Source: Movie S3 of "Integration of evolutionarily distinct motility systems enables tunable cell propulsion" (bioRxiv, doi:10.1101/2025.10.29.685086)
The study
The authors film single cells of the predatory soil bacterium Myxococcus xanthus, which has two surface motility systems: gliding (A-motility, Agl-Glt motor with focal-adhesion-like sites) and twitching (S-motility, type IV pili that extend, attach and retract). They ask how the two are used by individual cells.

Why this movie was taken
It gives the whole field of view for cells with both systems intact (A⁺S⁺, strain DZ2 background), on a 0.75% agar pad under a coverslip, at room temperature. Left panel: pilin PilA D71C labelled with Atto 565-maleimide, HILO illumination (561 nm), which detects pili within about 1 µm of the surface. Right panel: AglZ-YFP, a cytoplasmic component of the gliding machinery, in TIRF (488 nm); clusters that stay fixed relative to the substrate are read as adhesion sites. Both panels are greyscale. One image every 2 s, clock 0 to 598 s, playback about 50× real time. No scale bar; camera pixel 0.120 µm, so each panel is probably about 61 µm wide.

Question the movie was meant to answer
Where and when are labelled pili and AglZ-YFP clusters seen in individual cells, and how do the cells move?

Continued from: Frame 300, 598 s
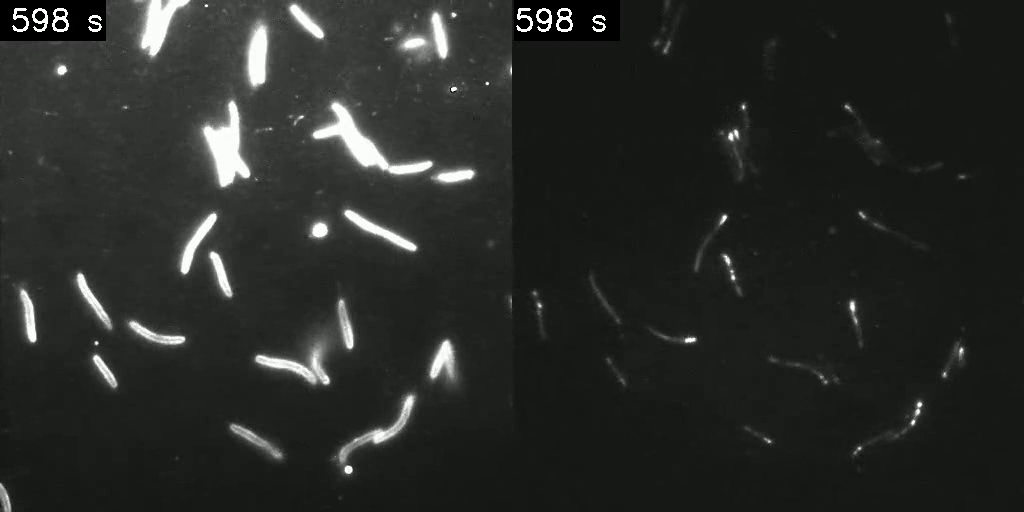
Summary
*M. xanthus* glides by pushing envelope motors against Agl-Glt complexes anchored to the substrate, and twitches by retracting attached type IV pili (known from other work). At 0 s, AglZ-YFP is already clustered in many cells, and several rods slide along their long axes, typically at 1–3 µm/min, while some neighbours with similar clusters stay still. Many cells shuttle: at least six turn between about 44 and 62 s, another group turns, starts or stops near 200 s, and single reversals follow (the left bent rod at about 206, 386 and 534 s; the curved, later sinuous, cell at about 54, 242 and 424 s). AglZ moves to the new front around each. Contacts are made and loosened as cells overlap, align and slide apart (82–226 s). Some AglZ clusters hold still while the cell slides past (0–70, 220–390 and 420–500 s), as expected for adhesion sites; others travel with the front, as a polar pool would. PilA stays mainly on cell bodies. One filament is followed from emergence to loss (342–360 s), and PilA streaks near the upper cluster stay put, probably as shed pili.

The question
This movie answers partly. For AglZ it is fairly clear: clusters lie along bodies and often at leading poles, move to the new front around reversals, and in several cells stay substrate-fixed. Movement is axial and mostly slow, and probably mostly gliding. It is not always smooth: the short rod at left (52–58 s) and the tilted cell left of the bottom pair (near 80, 130, 198 and 420 s) jump about 1 µm at 5–8 µm/min, with no visible pilus. For pili it is limited: a leading-pole wisp on the curved cell (134–146 s), a filament of about 4 µm on the isolated rod (342–360 s), and one growing from a non-moving rod (580–598 s). None changes the cell's speed. In the study's movie of a cell without the gliding motor on the same agar, pili likewise come and go while the cell barely moves. Dim, brief or out-of-depth pili could be missed, and bright clusters hide their neighbours' filaments, so the movie cannot exclude twitching or show how the two systems are coordinated.

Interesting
1. Cells turn together and end near where they began. Direction changes bunch at 44–62 s more than independently timed reversals would, with no shift of the substrate; the trigger is unknown, perhaps light or a mechanical disturbance. The isolated rod travels about 9 µm out by 204 s and returns to within 2 µm of its start, partly on a path more than 1 µm aside, so it is not simply following its own trail. Test: vary illumination, and track non-reversing *frz* mutants.

2. AglZ relocation and movement are loosely ordered. The horizontal cell gains AglZ at the new pole 20–35 s before each start (near 200, 420 and 562 s). The bent rod, the sinuous cell and the rod below the central cluster start 10–40 s before their new front brightens. Polarity switching and force production may be separable; fairly sure for the order, less for the cause. Test: faster imaging with MglA and a second motor label.

3. The isolated rod's pilus vanishes within about 4 s of reaching full length, without a pull. It may have retracted unattached, broken or left the lit layer; unsure. Test: compare retraction-deficient *pilT* cells, imaged several times per second.

